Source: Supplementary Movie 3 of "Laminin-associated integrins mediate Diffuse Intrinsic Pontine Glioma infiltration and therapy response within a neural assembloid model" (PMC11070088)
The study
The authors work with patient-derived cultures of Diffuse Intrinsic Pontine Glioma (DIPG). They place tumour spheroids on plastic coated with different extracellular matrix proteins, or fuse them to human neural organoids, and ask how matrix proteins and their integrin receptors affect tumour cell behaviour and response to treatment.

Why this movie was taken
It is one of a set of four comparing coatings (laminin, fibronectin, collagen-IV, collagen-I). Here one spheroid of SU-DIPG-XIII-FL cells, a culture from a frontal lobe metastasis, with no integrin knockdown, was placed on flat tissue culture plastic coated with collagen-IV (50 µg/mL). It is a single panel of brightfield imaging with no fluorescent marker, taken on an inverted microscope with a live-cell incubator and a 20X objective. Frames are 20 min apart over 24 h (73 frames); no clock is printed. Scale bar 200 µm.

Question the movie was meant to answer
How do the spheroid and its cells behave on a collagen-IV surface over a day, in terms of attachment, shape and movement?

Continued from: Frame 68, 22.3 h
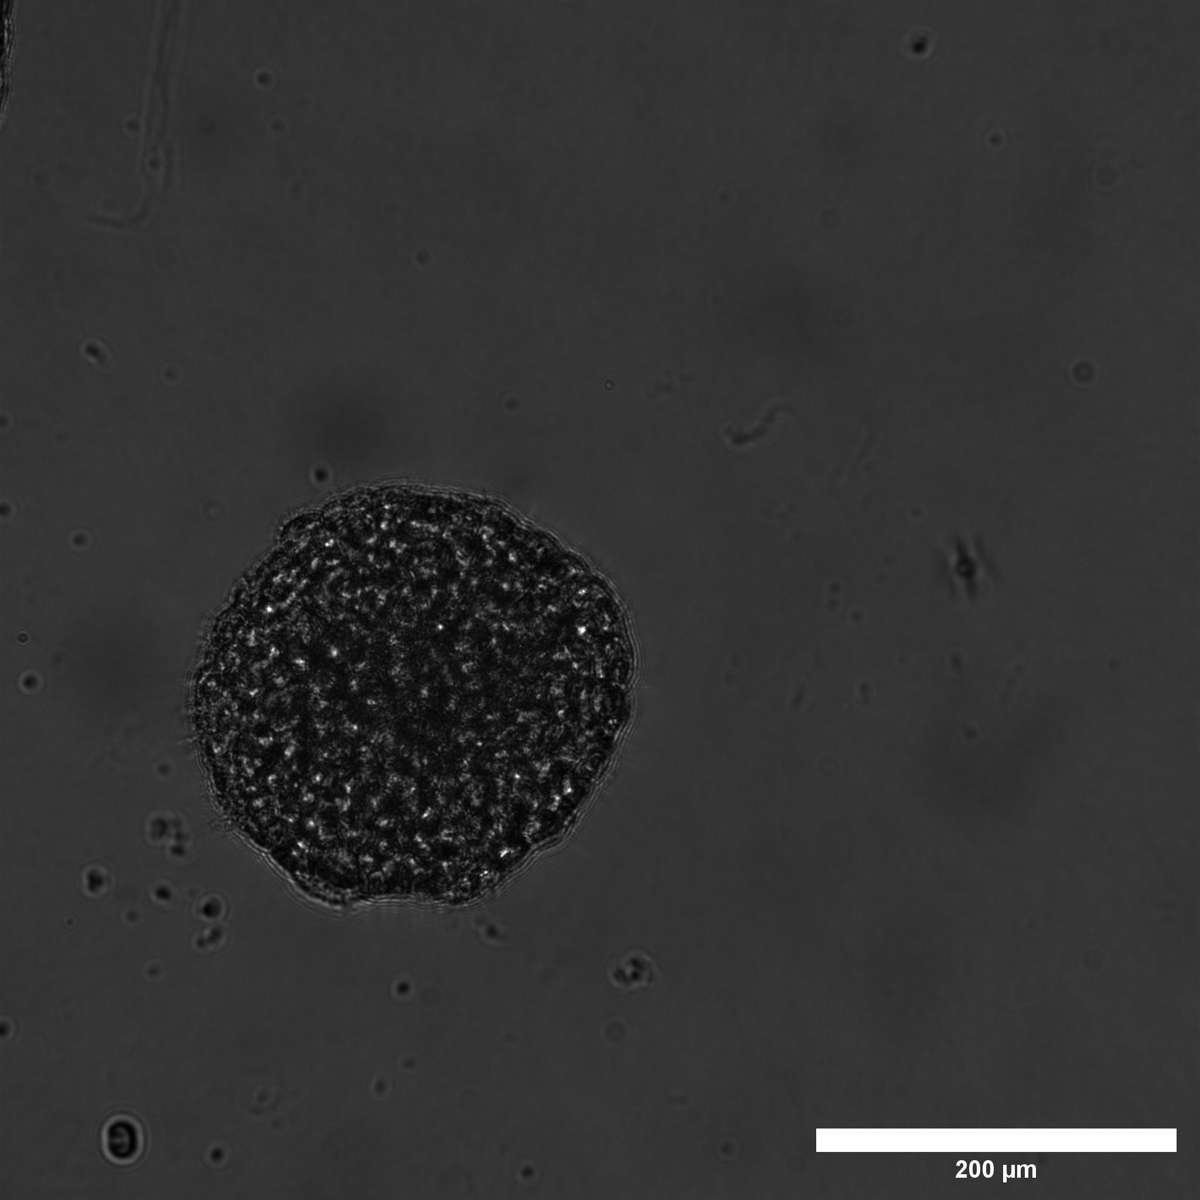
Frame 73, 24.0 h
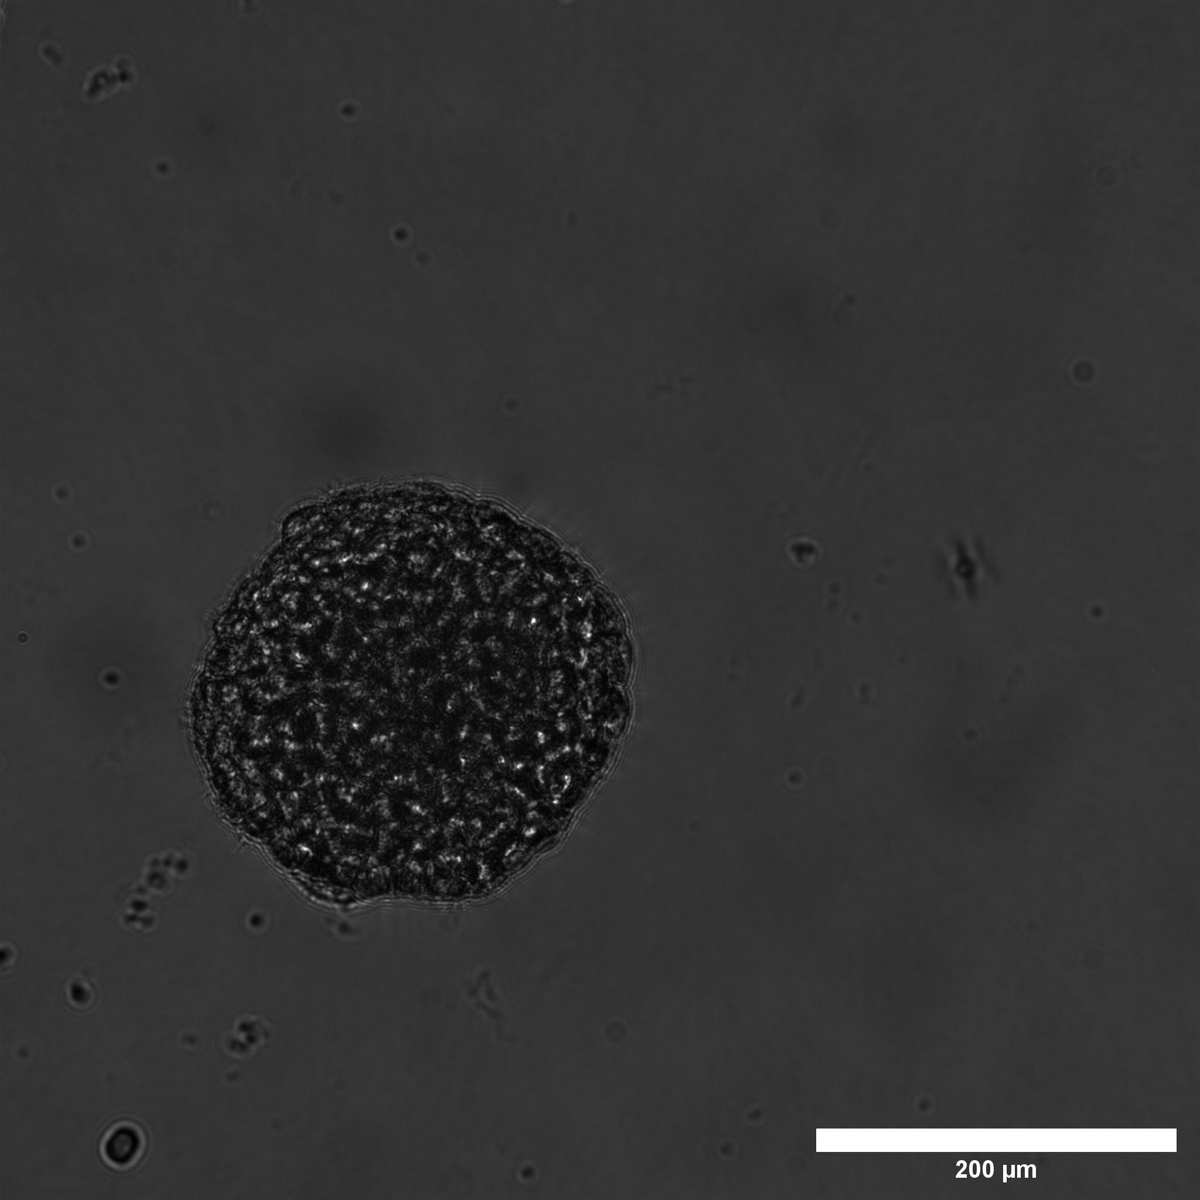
The spheroid ends the day as a cohesive ball that stays in place on collagen-IV without spreading. Its centre shifted by at most a couple of micrometres in 100 minutes, while a thin, angular body curved round it, travelling about 385 µm at 70–90 µm per 20 minutes. That path supports circulating medium. However, a clump passing below slowed from about 70 to 20 µm per step, so flow varies locally and the ball's stillness is weaker evidence for integrin attachment.

The neighbouring aggregate and strand left the field, so neither was firmly anchored. The upper shoulder became a small knob beside a flatter facet, and the lower lobe persisted, probably through local tension and cell rearrangement. Fine rim spikes came and went without starting outgrowth.

Over 24 hours the profile widened only slightly, from about 235 to 245 by 237 µm, through growth, slight flattening or tilt. Collagen-IV probably engages too few integrins to overcome cohesion, though this movie cannot measure them.

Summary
DIPG cells in a spheroid are bound by adhesion molecules and rounded by cortical actomyosin. They spread only if integrin contacts with the coating generate enough traction to overcome that cohesion. On collagen-IV, cohesion prevailed all day. From 0 to about 5 h the ball slid as a unit, ending roughly 55 µm from its start and turned by about 15 degrees. It had no leading edge, and after the first step its internal texture travelled with its outline, so passive sliding is more likely than crawling or rolling. Sliding and turning both ended soon after 5 h, although a nearby clump was then moving up to 190 µm in 20 minutes. Afterwards the ball only crept, staying within about 13 µm of its 8 h position and reversing direction at about 14 h. It was steadiest after about 21 h. Weak integrin attachment is a plausible cause, but weight or nonspecific sticking could also explain the hold. Rim cells formed and flattened bumps, notches and lobes, probably through local tension and rearrangement, with tilt contributing. The silhouette hardly changed until about 15 h, then grew by about 5% in area, ending near 245 by 237 µm; growth, slight flattening or a small focus change could explain this.

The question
The movie answers clearly for shape and outward movement: this spheroid stayed compact, and no cells were seen spreading from it or leaving it (compare 0.0, 8.0 and 24.0 h). For attachment it answers partly. Sliding between 0.0 and 5.0 h shows no firm early anchorage, and near-stationary behaviour afterwards shows a partial hold, but brightfield cannot show whether integrins bind collagen-IV. Whole-body movement was mostly early and probably passive. Cell movement within the ball is unresolved. Flat bodies that crossed the field moved with the medium, so they do not show crawling on this coating. In the companion movies, cells of the same line were spreading out on laminin within the first hour and the ball extended long processes on fibronectin from about 3–4 h, while on collagen-I it stayed round. The cells can therefore spread in this assay, and the coating probably matters, though one spheroid per coating cannot establish a ranking.

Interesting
The partial hold appeared only after about 5 h. It could reflect slow integrin engagement or matrix secreted by the tumour cells. I am fairly sure of the timing, but not of the mechanism. Calibrated flow after different times, with β1-integrin blockade and uncoated controls, plus vinculin imaging of the base, would test it.

The rim kept remodelling without outgrowth, including a lower lobe recognisable from about 16 h to the end. Surface cells may be mobile while still bound to neighbours. I am moderately sure the outline changed beyond tilt. Sparse nuclear labelling with 3D imaging, with and without myosin inhibition, would separate cell rearrangement from rolling.

Loose bodies became far more numerous after about 11 h, peaked at roughly 15–17 h and had fallen to about half or less by 24 h. They could be dying or shed cells, perhaps from neighbouring spheroids, or debris gathered by flow. The rise and fall are clear, but the source is not. Caspase and membrane-permeability dyes, differently labelled spheroids and cell-free wells would distinguish these.

One lone round cell pinched into two lobes at 10.7 h and was a single body again by 11.3 h, with its former width. Failed cytokinesis is the best fit, moderately sure; a nuclear label would show whether it became binucleate.

